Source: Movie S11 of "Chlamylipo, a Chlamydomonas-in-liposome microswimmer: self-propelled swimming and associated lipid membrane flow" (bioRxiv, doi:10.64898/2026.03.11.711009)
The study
The authors enclose the two-flagellated green alga Chlamydomonas reinhardtii in giant lipid vesicles by emulsion transfer, and use high-speed microscopy to study the vesicle, its membrane and the fluid on both sides of it.

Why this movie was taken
To follow the fluid outside the liposome. Tiny fluorescent beads were added to the external fluid as tracers; they are the bright spots in this single monochrome panel. Beads are followed within a focal depth of about 1 µm (40x objective). The membrane and the cell are not stated to be labelled in this movie. The strain is not stated for this movie; it is presumably one of the wild types (cc124 or cc125). The recording covers 1 s; companion clips of external flow were taken at 600 fps, and this one is played at 1/20 speed. The file has 601 frames but only about 301 distinct ones, so frames may be duplicated. No clock or scale bar is visible in the frames shown.

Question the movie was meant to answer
Does the fluid outside the closed membrane move while a live alga is enclosed, and if so, where, in which directions and with what timing?

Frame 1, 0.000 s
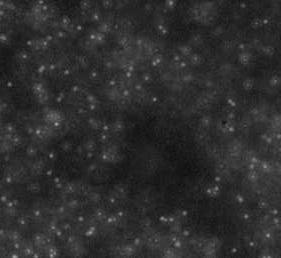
The system is a swimming alga sealed inside a lipid vesicle. Chlamydomonas normally pulls itself forward with a breaststroke of its two flagella, known from other work to beat at roughly 50 Hz. At this scale viscosity overwhelms inertia, so fluid moves only while something pushes it, and each power stroke and recovery stroke drives flow in opposite directions. Here the flagella can stir only the internal fluid directly. Because a fluid bilayer can shear in its own plane, bend or be carried along, the membrane could pass that force to the water outside, and the tracer beads in that water would report it. An oscillation at the beat frequency would point to flagellar strokes, steady drift to net pumping or vesicle movement, and random jitter to Brownian motion alone.

At this instant the beads surround a poorly lit, irregular zone near the centre where almost none are in focus. The liposome probably occupies this zone and excludes them, although uneven bead density could contribute. Inside it lies a very faint, paler disc a little over a quarter of the zone's width, probably the out-of-focus cell, though nothing labels it. The membrane and flagella cannot be made out, so the cell's orientation remains unknown. In-focus beads are sharp points and deeper ones are haze; a single frame cannot show whether the flagella are beating or the fluid is moving.

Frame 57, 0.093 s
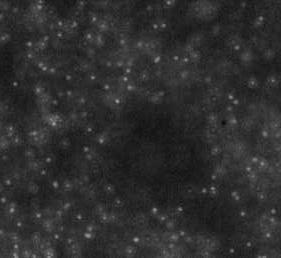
The water outside the liposome is moving in a coordinated way that reverses, which random jitter would not produce. Beads on one flank of the dark zone travel together toward its upper side until about 0.06 s, then turn back by 0.093 s, with a net shift outward. Beads beneath the zone move up and sideways, those along its upper edge sideways and down, and several farther away shift much less. Such different local directions rule out simple drift of the whole field.

A faster, smaller back-and-forth already rides on this turn, with a burst of bead movement about every 25 ms (0.018, 0.042, 0.065 and 0.092 s). That is close to a flagellar beat period, so the alga is probably beating and its strokes are probably passing through the membrane. The turn itself is slower and must reflect several strokes, a turning cell or vesicle movement. The bead-poor zone extends outward on that flank, perhaps because the vesicle bulged or shifted, or because flow carried beads away. Neither the membrane nor the flagella are resolved.

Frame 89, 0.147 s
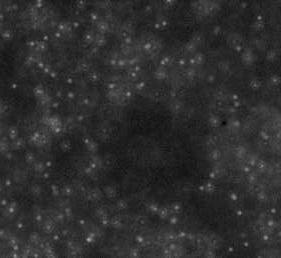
The alga probably keeps driving the outside water, and its fast rhythm stands out as distinct jumps on top of the slow drift. Along the upper edge of the bead-poor zone, beads ease upward, jump sideways and slightly down near 0.12 s, rise again, then jump the same way by 0.147 s. On the flank that reversed earlier, beads move mainly downward, with larger steps at those same two moments. Linked steps on different sides suggest one shared, pulsed drive. At the full recording rate the near beads oscillate at about 40 Hz here, one cycle every 25 ms, which is in the range of a flagellar beat.

Strokes don't fully cancel: beads end displaced along the upper edge, down both flanks, inward below and weakly up beneath the zone, while distant beads shift less. This resembles return loops, probably from membrane flow or a moving vesicle. The slow reversal noted earlier may therefore be drift averaged over several strokes.

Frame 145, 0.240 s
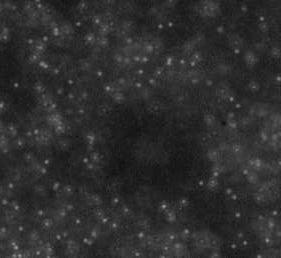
The pulsed drive continues, so the alga is probably still beating and still passing force through the membrane. Beads at the upper edge of the bead-poor zone zigzag: up and back at 0.162 s, sideways by 0.178 s, up at 0.193 s, then down and sideways by 0.208 s before rising again. Several flank beads dip at 0.178 s and recover by 0.193 s, again suggesting a shared drive. A nearby row farther out makes smaller steps, as expected if the force spreads from the vesicle and weakens with distance. Bursts of movement still come about every 26 ms, near 38 Hz.

The net flow has partly changed. Upper-edge beads end farther along and farther out, though they gain little sideways after about 0.18 s, and beads beneath still shift up and sideways. Several flank beads now rise, weakening the earlier picture of steady return loops down both flanks. The cell has probably rolled: companion clips that match this recording are labelled as the plane midway between the flagella up to about 0.187 s and as the flagellar plane from about 0.190 s. The bead-poor zone and the faint disc inside it also creep toward the clump-side flank, so some slow vesicle movement is likely.

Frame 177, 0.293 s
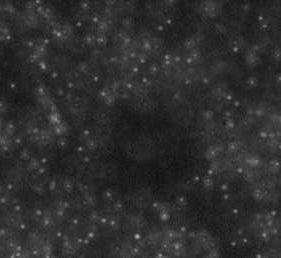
The enclosed alga is probably still driving outside water, but one sustained flow now dominates over the back-and-forth. Beads along the upper edge and beneath the bead-poor zone move toward the same flank, beads on the opposite flank move in toward the zone, and beads ahead move outward. Near beads travel several times farther than many distant ones, so drift of the whole field cannot explain it. This strengthens the case for the vesicle itself moving that way, though its edge is still unseen.

Translation alone would part the water ahead. Instead, flank beads rise strongly while those at the upper shoulder descend, so the two streams converge. Membrane sliding forward along both sides could do this, with the excess water leaving outward or out of the focal plane.

Several beads move fastest before 0.267 s, then slow until about 0.285 s. Small zigzags persist, but sampling is too coarse to match them to strokes.

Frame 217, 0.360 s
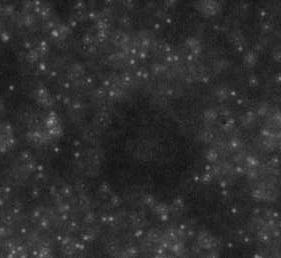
The enclosed alga is probably still driving the outside water, but the net flow has turned. Beads above the bead-poor zone first continue toward the flank with the bright bead cluster, slow after about 0.305 s, and then most move outward, with a larger step near the end. Beads beneath move in toward the zone. On that flank, beads that had been rising move outward, then descend after about 0.315 s.

Outflow ahead, inflow behind and backward flow along one flank would fit a vesicle now pushing toward its upper side, and the bead-poor zone does shift slightly that way. The opposite lower flank has little net movement, so the loop is one-sided. The forward membrane sliding I suggested earlier was therefore temporary at best. The alga may have reoriented, but neither its flagella nor the membrane is resolved.

Upper-edge beads also step up and back together about every 22 ms, and beads on the opposite flank swing sideways at the same pace, roughly 43 Hz. Distant beads do not, which argues against camera shake. A swing felt on both sides suggests that each stroke rocks or deforms the whole vesicle.

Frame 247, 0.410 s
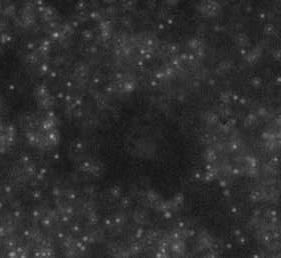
The enclosed alga is probably still beating, and each cycle now carries water along the upper side of the vesicle, away from the bright bead cluster, in place of the earlier outward flow there. Beads at the upper edge of the bead-poor zone dip at 0.368 s, slip back at 0.377 s and rise forward by 0.385 s, then repeat this at 0.393, 0.402 and 0.410 s. They end well ahead of where they began, so the drive is a ratchet with incomplete return, as unequal power and recovery strokes would give. Beads farther out move less, and beads across the zone swing gently to and fro with little net gain, while distant beads hardly respond, which again argues against camera shake.

The repeat of about 25 ms, or 40 Hz, agrees with the earlier 22 to 27 ms.

Near the cluster, lower-flank beads jump downward before 0.368 s, then nearly stall, while beads above them creep up. Water beneath also advances, but the opposite flank gains almost no ground. For these 50 ms that favours local membrane sliding over movement of the whole vesicle, though neither the membrane nor the flagella are resolved.

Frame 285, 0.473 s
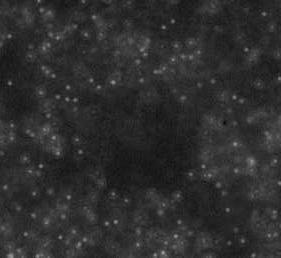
The enclosed alga is probably still pumping outside water through the membrane, and the push strengthens after a brief lull. Beads along the upper edge of the bead-poor zone make little sideways progress until about 0.442 s, then advance in larger, partly reversed steps, the biggest near 0.473 s. On the flank they approach, near beads climb steadily after 0.442 s.

These two streams converge at the upper shoulder, where beads oscillate with little net travel. A bilayer hardly compresses, so if the membrane slides with this water, it must leave the focal plane there, probably passing over or under the vesicle. Bead clumps just outside that flank barely move, so the streams are not simply water pushed ahead. Yet the vesicle does seem to creep that way: beads on the opposite flank follow inward and the bead-poor zone shifts with them, far more slowly than the near beads move. Some beads farther above shift slightly in the opposite direction, suggesting a local return flow and ruling out field drift.

Near beads repeat their to-and-fro about every 26 ms, or 38 Hz, within the range seen before.

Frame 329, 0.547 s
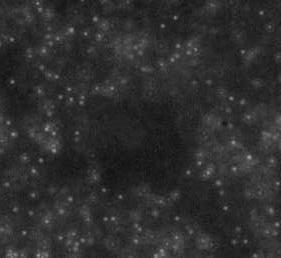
The enclosed alga is probably still driving the outside water, but forward transport along the upper edge fades while the back-and-forth at the shoulder persists. A bead on the upper edge advances quickly toward the upper shoulder until about 0.522 s, then almost stalls. Beads climbing the cluster-side flank slow at about the same time, suggesting that both streams share a drive, perhaps membrane sliding around the vesicle.

Where the streams meet, shoulder beads swing outward at 0.510 and 0.535 s and inward and down at 0.522 and 0.547 s. At the full recording rate this is a cycle near 26 ms, or about 38 Hz, and the swings are slightly larger here than before, while those along the upper edge shrink. Some beads blur as they near the shoulder, supporting the earlier idea that water leaves the focal plane there.

Water beneath also moves toward the cluster side, and the opposite flank keeps creeping inward as the bead-poor zone shifts the same way. Slow vesicle movement therefore accompanies the probable membrane sliding, although beads beyond the cluster shift little or the other way, which excludes uniform drift.

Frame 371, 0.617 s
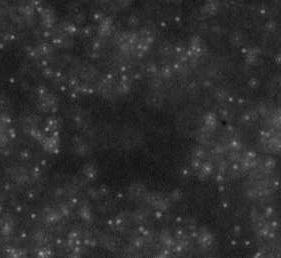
The enclosed alga probably keeps beating, and the outside water it drives now turns one corner of the vesicle as a continuous stream. On the flank beside the dense bead clump, a near bead climbs steadily while its partner fades out of focus, and beads at that shoulder move up and away from the clump along the upper edge. Here the stream turns the corner, unlike the convergence described earlier.

A close bead pair at this shoulder reveals shear: the inner bead overtakes the outer one, turning the pair, while the clump outside barely moves. Flow strongest next to the vesicle fits sliding membrane dragging water. Beads beneath also shift away from the clump, but beads on the opposite flank still ease inward and the bead-poor zone keeps creeping toward the clump, so the vesicle is not being carried along with this stream.

The pair slips back at 0.558, 0.582 and 0.605 s and advances between, a roughly 24 ms rhythm consistent with incompletely reversed strokes. At the full recording rate it comes out at about 41 Hz.

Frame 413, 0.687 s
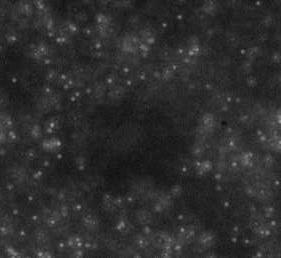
The stream around the vesicle has reversed on the flank beside the bead clump, so the alga, if it still drives this water, is probably pushing in a new direction. Beads that climbed there now descend, then turn the lower corner and run beneath the bead-poor zone, away from the clump. At the upper shoulder, a bead that had been advancing slides back toward the clump, while beads just outside it move the other way. Forward transport along the upper edge nearly stalls. The corner-turning stream I described at 0.617 s was therefore temporary.

The clump's innermost bead sinks steadily past its outer neighbours. This is shear strongest near the vesicle, as expected if sliding membrane drags the water. Meanwhile the bead-poor zone and its faint inner disc advance toward the clump, and the opposite flank follows inward and up. The vesicle therefore creeps forward while the water beside it slips backward, as along a swimmer's sides.

The beat persists: beads beneath rise to 0.630 s, drop sharply by 0.640 s and keep swinging up and down roughly every 20 ms, less regularly than before. A reoriented cell could explain the new flow, but its flagella are not resolved.

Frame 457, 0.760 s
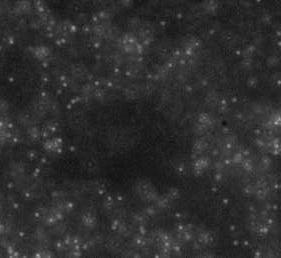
The enclosed alga probably keeps beating, and the outer water now converges on the flank with the compact bead clump. Upper-edge beads, nearly stalled before, stream toward that flank and down around its shoulder, while beads beneath follow more slowly, mostly after 0.735 s. The descending flow beside the clump has reversed: a bead at the lower corner sharpens into focus and climbs past the clump's innermost bead, which also rises slightly.

This repeats the converging pattern of 0.293 and 0.473 s, so the flow alternates between a few states, probably as the cell rolls. Beads on the opposite flank ease inward, and the bead-poor zone spreads toward the clump until it nearly touches it, so the vesicle advances or bulges here. The clump itself barely moves and near beads travel several times farther than the zone. Membrane sliding, with water leaving the focal plane, therefore probably adds to this advance.

The climbing bead makes large steps by 0.712, 0.735 and 0.760 s and nearly stalls between, while the clump's inner bead swings outward and back. Three cycles near 24 ms match the earlier rhythm of about 40 Hz, which the full recording rate confirms.

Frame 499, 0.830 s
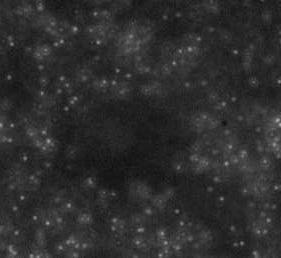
The enclosed alga probably keeps beating, and water beside the clump now flows outward instead of converging there. The clump, nearly stationary in earlier notes, is pushed away from the bead-poor zone, most clearly by 0.830 s. Beads just below it also move outward and, mainly after 0.795 s, sink, while the formerly climbing bead stops and fades from focus. Beads beneath the zone move up and toward this flank.

Outflow ahead and following flow beneath fit a vesicle that advances or bulges this way. The opposite flank moves inward only slightly, so a local bulge fits this brief outflow at least as well as translation. New blurred beads along the upper edge suggest that water also crosses the focal plane.

Three beads at the upper shoulder rise at 0.772, 0.795 and 0.818 s and drop between, with little net travel. This is a cycle near 23 to 26 ms, and the near beads as a whole oscillate at about 39 Hz here.

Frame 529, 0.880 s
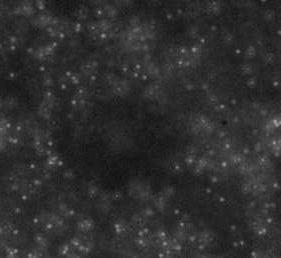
The enclosed alga probably keeps beating, and the outer water on the clump's flank has reversed again: instead of being pushed outward, it is drawn toward the vesicle and splits. A bead above the clump moves almost straight inward; those nearer the upper shoulder rise and stream along the upper edge away from the clump, while the clump sinks and edges inward. This is roughly the reverse of the converging pattern at 0.760 s.

Membrane sliding away from this flank in both directions would draw water in this way. The bead-poor zone's front does not visibly retreat and beads on the opposite flank still shift inward, so neither a collapsing bulge nor backward movement of the vesicle explains the inflow well.

Flank beads step inward together by 0.838, 0.863 and 0.880 s and slip partly back between, while beads across the zone creep with smaller swings. At the full recording rate the flank's inward peaks fall about 23 ms apart, so the beat rhythm of roughly 40 Hz continues through the reversal.

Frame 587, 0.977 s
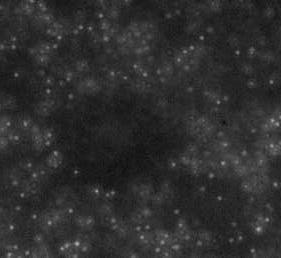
The enclosed alga probably keeps driving the outside water, and the splitting flow beside the bead clump has reversed into converging streams. The clump first sinks and edges inward, but after about 0.912 s its brightest remaining bead rises past its start while most of the clump blurs. Near flank beads climb as upper-shoulder beads descend toward them. Beads beneath the bead-poor zone, having sharpened into focus, run toward the clump, fastest around 0.945 to 0.960 s.

The converging pattern seen at 0.293, 0.473 and 0.760 s has now returned, at intervals of about 0.2 to 0.3 s. Such spacing suggests a slow cycle of about 4 Hz laid over the beat. Free Chlamydomonas rolls about its axis at 1–2 Hz [PMC7617974], and a two-flagellated cell presents the same plane twice per turn, so rolling at about 2 Hz could explain it. The blurring clump supports water leaving the focal plane. Opposite-flank beads ease inward as the vesicle keeps creeping forward, but beads outside and above the clump also move inward, so membrane sliding probably contributes too.

Small sideways zigzags persist at about 38 Hz.

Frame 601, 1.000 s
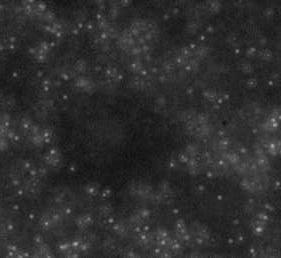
The enclosed alga is probably still driving the outside water, and one brief push now dominates. Near beads along the cluster-side upper edge, beside the clump and beneath the bead-poor zone all shift toward or past that flank, mostly by 0.985 s. They then creep or stall through 1.000 s, while the clump's innermost bead slips partly back. This surge of about 10 ms with incomplete return fits a single power stroke, in step with the bursts that have come about every 25 ms.

The stream that converged at 0.977 s now escapes partly outward past the clump. Lower beads on the opposite flank follow slightly inward, while upper ones drift the other way and distant beads hardly move, so field drift is excluded. Vesicle advance, a local bulge and membrane sliding probably act together.

Over the second, the bead-poor zone and the faint disc inside it moved together by about 40% of the zone's width toward the clump-side flank and slightly upward, so the vesicle probably swam while its membrane stirred the water. Beat-like steps near 40 Hz rode on slower flows that reversed about four times a second. The link to strokes stays inferential because the flagella and membrane were not resolved.

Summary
A swimming alga sealed in a lipid vesicle probably shakes and pushes the internal fluid with its two flagella. The membrane passes part of that force outward by sliding, deforming and moving as a whole, and the outer water stops almost as soon as the push does. Three motions are superimposed. The fastest is a to-and-fro of near beads at about 40 Hz, present throughout. The second is a slower flow that reverses along the upper edge, the clump-side flank and beneath the bead-poor zone in a cycle of about 4 Hz: it ran toward the clump-side flank at 0.293 s, away along the upper edge by 0.410 s, converged at 0.473 s, rounded a corner at 0.617 s, converged at 0.760 s, split at 0.880 s and converged again at 0.977 s. The slowest is a fairly steady advance of the bead-poor zone, by about 40% of its width in the second, toward the clump-side flank and slightly upward. A faint disc inside, probably the cell, moved with it, so the vesicle itself probably swam.

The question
Yes for movement, place, direction and timing; partly for cause. The outside water moves throughout, and near beads travel far more than distant ones, which excludes whole-field drift, while neighbours move together, which Brownian motion would not explain. Motion is strongest along the upper edge, the clump-side flank and beneath the zone, and weaker on the opposite flank, which still swings at the beat rhythm and trails inward. Bursts recur about every 24.5 ms, or 41 Hz. The recording gives some seven distinct frames per burst, so this is not aliased. The movie does not show that flagella cause the flow, because they and the membrane are unresolved and there is no control without a living cell.

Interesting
1. The bead-poor zone moves as a unit: its trailing edge retreats steadily and the inner disc keeps pace, while its front edge advances further and less evenly, so the zone looks 10–15% larger by the end. I am confident of the advance, less so of the widening, which could be a bulge, cleared beads or a change of focal level. A membrane dye with fast focal stacks would separate these; empty vesicles or immotile mutants would serve as controls.

2. The slow flow reverses about four times a second. Free Chlamydomonas rolls at 1–2 Hz [PMC7617974], and a two-flagellated cell presents the same plane twice per turn, so a roll near 2 Hz would give this. Companion clips matching this recording are labelled as the median plane at 0.107–0.187 s and the flagellar plane from 0.190 s, which supports rolling. Confidence is moderate. Imaging the eyespot alongside the beads would test it.

3. Near beads ratchet at about 40 Hz, slower than the roughly 50 Hz of free cells and than the 52 Hz flicker in the companion membrane-deformation clip. Different cells, temperature, or load from the vesicle could explain this. Unequal strokes or a yielding membrane could spoil the cancellation and leave net displacement each cycle. Confidence is high for the frequency and low for its cause. Flagellar imaging alongside the beads, with membranes of different stiffness, would test it.

